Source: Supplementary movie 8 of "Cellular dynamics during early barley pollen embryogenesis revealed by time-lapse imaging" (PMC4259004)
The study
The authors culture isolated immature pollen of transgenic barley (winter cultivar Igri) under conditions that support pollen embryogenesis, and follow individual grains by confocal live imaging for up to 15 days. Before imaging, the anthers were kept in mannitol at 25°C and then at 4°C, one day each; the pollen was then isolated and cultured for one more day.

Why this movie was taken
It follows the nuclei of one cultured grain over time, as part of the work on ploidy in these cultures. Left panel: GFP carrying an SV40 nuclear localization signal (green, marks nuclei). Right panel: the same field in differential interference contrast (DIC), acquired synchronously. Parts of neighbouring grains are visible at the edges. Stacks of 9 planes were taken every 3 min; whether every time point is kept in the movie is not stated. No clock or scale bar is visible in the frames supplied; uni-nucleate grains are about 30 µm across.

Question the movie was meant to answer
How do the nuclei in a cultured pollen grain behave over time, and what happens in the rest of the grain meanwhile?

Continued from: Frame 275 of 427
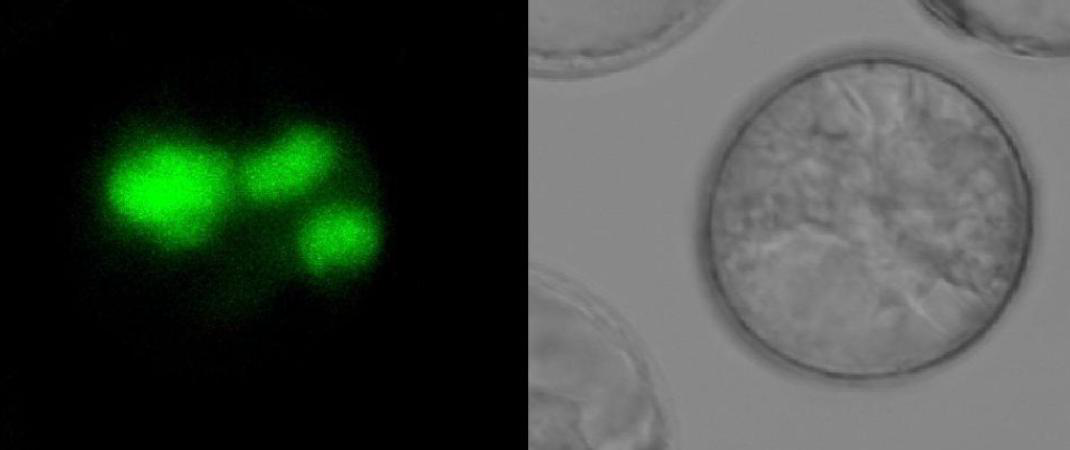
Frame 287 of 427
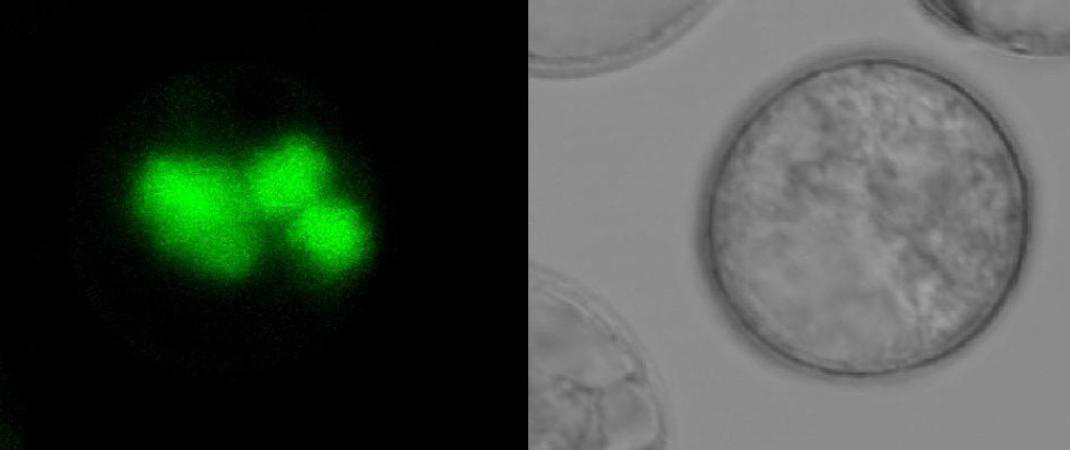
The larger cell now resolves into two daughter nuclei, so its mitosis did separate the chromosomes and the grain very likely holds four nuclei. Its single profile drew out into two offset lobes, one bright and narrow, the other broader and dimmer, while the very bright core shrank to a band between them. That is what two stacked nuclei sliding apart would produce. They still overlap, so contact or a membrane bridge cannot be excluded, and late on both shifted toward the partition and closed up slightly.

The smaller cell's daughters became plumper and brighter, consistent with continued import and interphase expansion, and moved together until only a thin dim seam remained. A thin new wall could lie in that seam, or cytokinesis could have failed; DIC shows no clear plate.

The gap between the two cells has narrowed, but I see no merger. Granular cytoplasm keeps rearranging beside the large vacuole, with brief straight lines near one end of the old partition. These could be strands or young walls, and part of the partition stays visible at the other end.

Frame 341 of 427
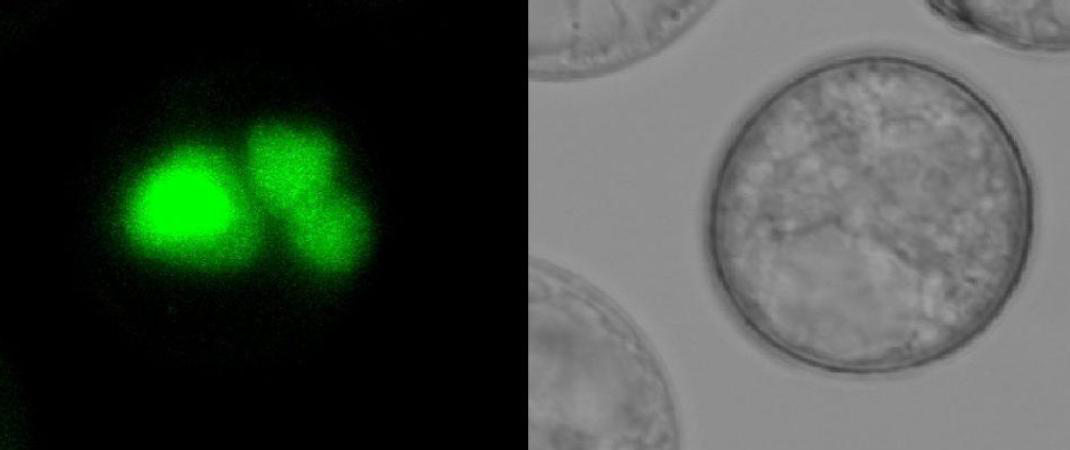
All four nuclei have probably stayed in interphase, with the larger cell's pair sliding back into overlap. Its two offset lobes drew into one compact, rounded profile, and the very bright core grew from a band to most of its area. A dimmer margin persists, widest toward the large vacuole, so two stacked nuclei explain this better than a completed fusion. The pair's total signal rose by about a quarter, so continued import also brightens the core, and contact or early fusion inside it remains possible.

In the smaller cell, one daughter repeatedly widened and dimmed, then narrowed and brightened, while its total signal stayed nearly constant for most of the interval: it is probably a flattened nucleus rocking between face-on and edge-on. Its sister dimmed without broadening and may have shifted in depth. Because the other pair brightened meanwhile, this is not a general imaging change. Midway a clear dark gap opened between the sisters before they touched again, which shows they had not fused by then; a wall between them is still unproven.

Meanwhile the large vacuole regained a sharp edge as granular cytoplasm gathered around the nuclei. This resembles the cytoplasmic gathering before the last mitosis, but no envelope has visibly opened. The gap between the two cells narrows without any clear merger.

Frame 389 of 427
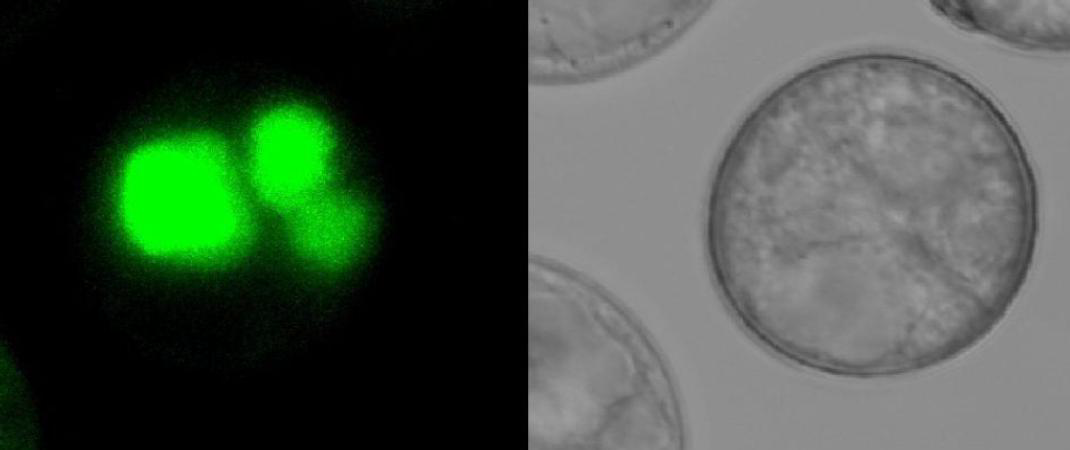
The grain remains in interphase, and some of its nuclei are still accumulating reporter. In the larger cell the bright core has spread through nearly the whole profile, and its signal rose by at least 40%. Continued synthesis and import, together with tight stacking of the two nuclei, are enough to explain this. A lopsided dim margin remains, now mostly toward the partition, where a second nucleus could lie, though part of it may be light from the neighbouring cell. The core is too saturated to reveal a boundary inside, so fusion is neither shown nor excluded.

The smaller cell's daughters stay distinct. A dimmer seam opened between them midway; then one brightened quickly and gained over half again as much total NLS-GFP without shrinking, while its sister's total barely changed. Turning edge-on would not change the total, so this nucleus is mainly gaining reporter, with some light perhaps added by the larger pair. The lasting contrast argues against an open connection between the sisters and against a general rise in detection.

Granular cytoplasm has blurred the large vacuole's edge, and a stretch of partition near the outer wall is clear again. Allowing for the offset, two smooth, rounded areas beside it match the smaller cell's nuclei. A darker band between them could be a young wall, but is not conclusive. Neither cell shows reporter release into the cytoplasm that would mark mitosis.

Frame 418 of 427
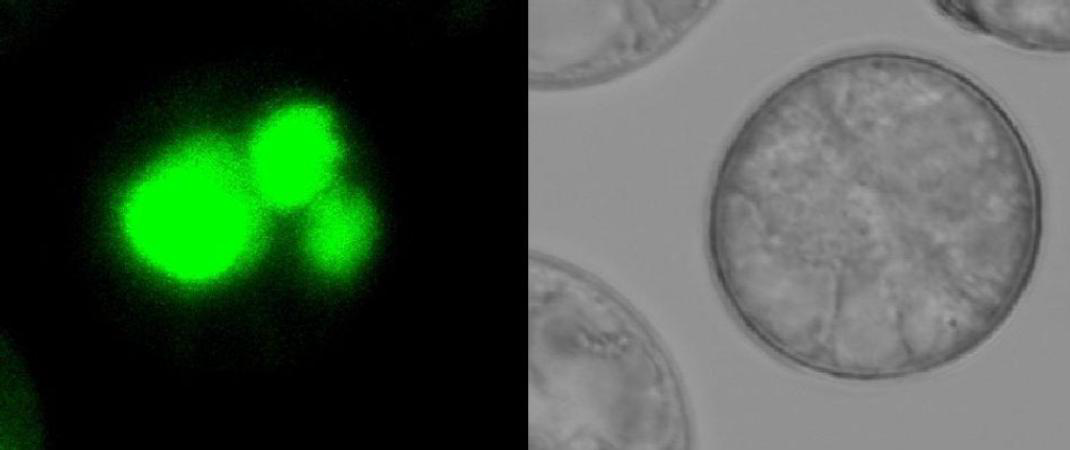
Both cells are still in interphase: NLS-GFP stays in the nuclei, with no release into the cytoplasm. In the larger cell, the squarish bright core became almost round, which alone could fit a fused nucleus. The dim margin facing the smaller cell has meanwhile broadened into a shoulder. A second nucleus shifting underneath the first could produce this, so the count of two there still fits; light from outside the focal plane is another possibility.

The smaller cell's dim nucleus brightened by about a fifth and became slightly slimmer as a dimmer seam reopened between the sisters. Partial turning edge-on and further import could both contribute, because its total signal also rose a little. The pair remain separate nuclei.

Meanwhile cytoplasm broke up the large vacuole. Shifting strands crossed it, granular cytoplasm briefly filled much of it, and several small clear compartments then appeared. Strands now run from the central cytoplasm, probably around the nuclei, to the outer wall. Their rapid rearrangement indicates transvacuolar strands, not walls. Such strands can precede mitosis in other plant cells, but also occur in interphase.

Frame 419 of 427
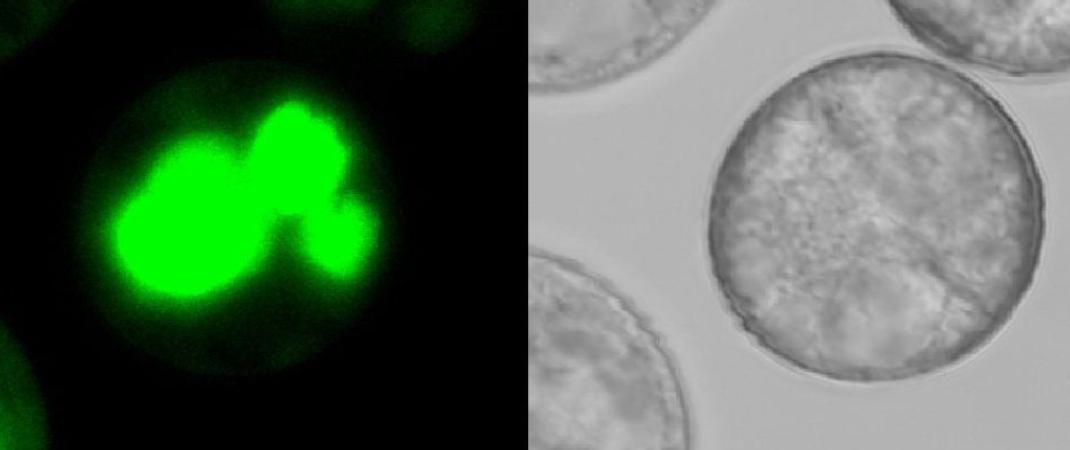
The four-nucleus reading gains support: the larger cell's shoulder now has a rounded outline, with a notch where it meets the main body. Two overlapping nuclei explain this better than the out-of-focus light I had allowed, and they weaken the idea that the pair had fused into one round nucleus. A lobed nucleus joined by a bridge remains possible, because saturation hides the boundary.

The overall brightening is probably not biological. All nuclei, the pollen wall and neighbouring grains brighten in one step, while DIC contrast also changes and a neighbour is displaced, suggesting altered settings or focus, perhaps after a pause. The apparent contact between nuclei across the partition is therefore probably spread light, not fusion; a dimmer seam still marks it.

The larger cell's transvacuolar strands have given way to one rounded clear area, through rearrangement or a different focal plane. The partition again shows clearly across much of the grain, and strong nuclear NLS-GFP still indicates interphase.

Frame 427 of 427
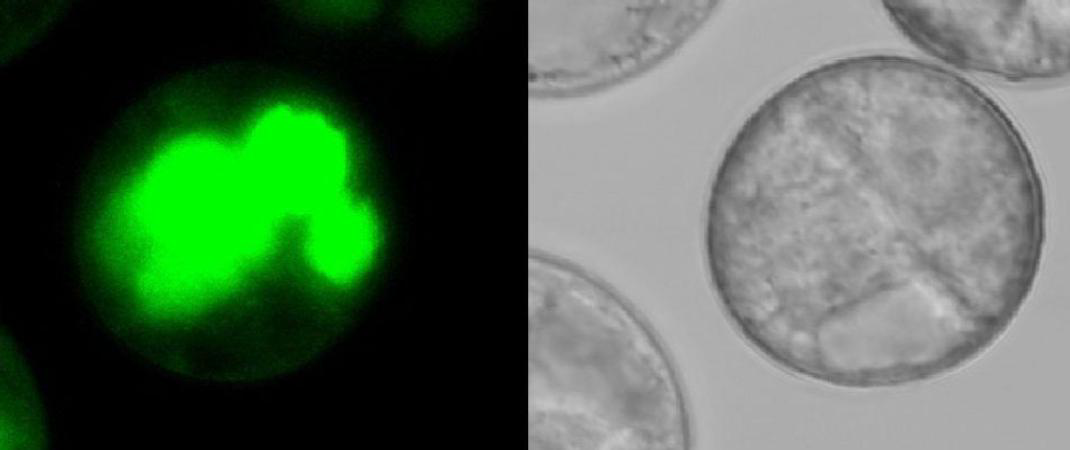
In the larger cell, one nucleus has probably gone through mitosis while its neighbour stayed in interphase. The cytoplasm around the nuclei first became coarsely granular. The nucleus nearer the outer wall then lost its boundary within one frame, and NLS-GFP spread through the cytoplasm up to the vacuole's edge, as expected when the envelope opens. The nucleus nearer the partition kept a bright, rounded profile. About four frames later, roughly as fast as in the two previous mitoses, signal has gathered into a compact body beside the vacuole, probably a daughter nucleus resuming import. The second daughter may be hidden under the intact nucleus; rupture and resealing of an envelope remains possible.

A fused nucleus would not break down in only one part, so fusion of this pair is very unlikely. The unequal timing hints that a wall separates them, although DIC shows none clearly.

The smaller cell's nuclei remain in interphase, so the two cells' synchrony is gone. The partition persists, and the vacuole has become a sharp-edged compartment. Two further nuclei, and any new wall, remain unconfirmed as the movie ends.

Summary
A stressed barley pollen grain can leave the pollen pathway and divide repeatedly, and its ploidy depends on whether sister nuclei are kept apart. Times assume that every 3-min time point is kept, which is not stated. Two interphase nuclei sharing cytoplasm at the start became one round nucleus, very probably by fusion, which entered mitosis at about frame 48 (2.4 h). Two daughters re-formed by frame 64 (3.2 h) with no evident wall, and by frame 80 they lay stacked together. The pair entered mitosis together at frame 167 (8.3 h), yet gave only two visible products. A one-sided cell plate then crossed the grain (frames 174–186), and by frame 207 (10.3 h) two unequal cells were separated. Both entered mitosis one frame apart (frames 267–268, 13.3 h), and probably held four nuclei by frame 287 (14.3 h). At frame 423 (about 21 h) one larger-cell nucleus probably began dividing alone. Throughout, vacuoles and granular cytoplasm rearranged around moving nuclei, often gathering beside them.

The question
The movie answers it partly. Nuclei move, turn, swell and divide, shown by NLS-GFP release and re-import (frames 48–64, 167–175, 267–275). Early on, two nuclei very probably merged (1–47): their profile rounded to about 1.25 times the original diameter, and DIC showed one nuclear outline before breakdown. A later notched pair gave two visible daughters (146–175), so chromosome sets may have combined twice. This fits the authors' caption, spontaneous genome doubling, and other work naming nuclear fusion as the main doubling route in barley microspores after mannitol and cold [PMC4686604]. After a partition formed (174–207), nuclei approached it but none visibly crossed. Meanwhile vacuoles joined and broke up, and cytoplasm gathered around nuclei and bridged to the partition before mitosis (268). DNA content is unmeasured, overlap in depth hides boundaries, and late saturation leaves the final count uncertain.

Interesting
1. The notched pair still showed two lobes one frame before breakdown, yet gave two visible products (frames 166–175). Adjacent nuclei may share one spindle, raising ploidy even without interphase fusion. My confidence is moderate, because a bridge or a hidden nucleus remains possible. Labelled histone and tubulin, imaged in full stacks, would show whether chromosomes share a spindle; DNA measurement would test ploidy.

2. No wall was evident after the first filmed mitosis, but the next built one (frames 64–92, 174–207). In the study's Type I embryogenic grain, by contrast, a partition appears within about 25 frames of the first filmed nuclear breakdown. Failed cytokinesis may leave an early window for nuclei to rejoin. I am fairly sure of the later wall, less so of the early failure. Phragmoplast and callose markers could test this, as could blocking plate formation and scoring nuclear rejoining and ploidy.

3. Sister cells entered mitosis one frame apart (frames 267–268), but later one larger-cell nucleus probably broke down without its neighbour (frames 423–427). Shared inheritance or plasmodesmal exchange could set timing, and a hidden wall could end it. I am confident of the synchrony, moderately of its loss. Cell-cycle reporters, plasma-membrane labelling and photoactivated tracers would separate these.

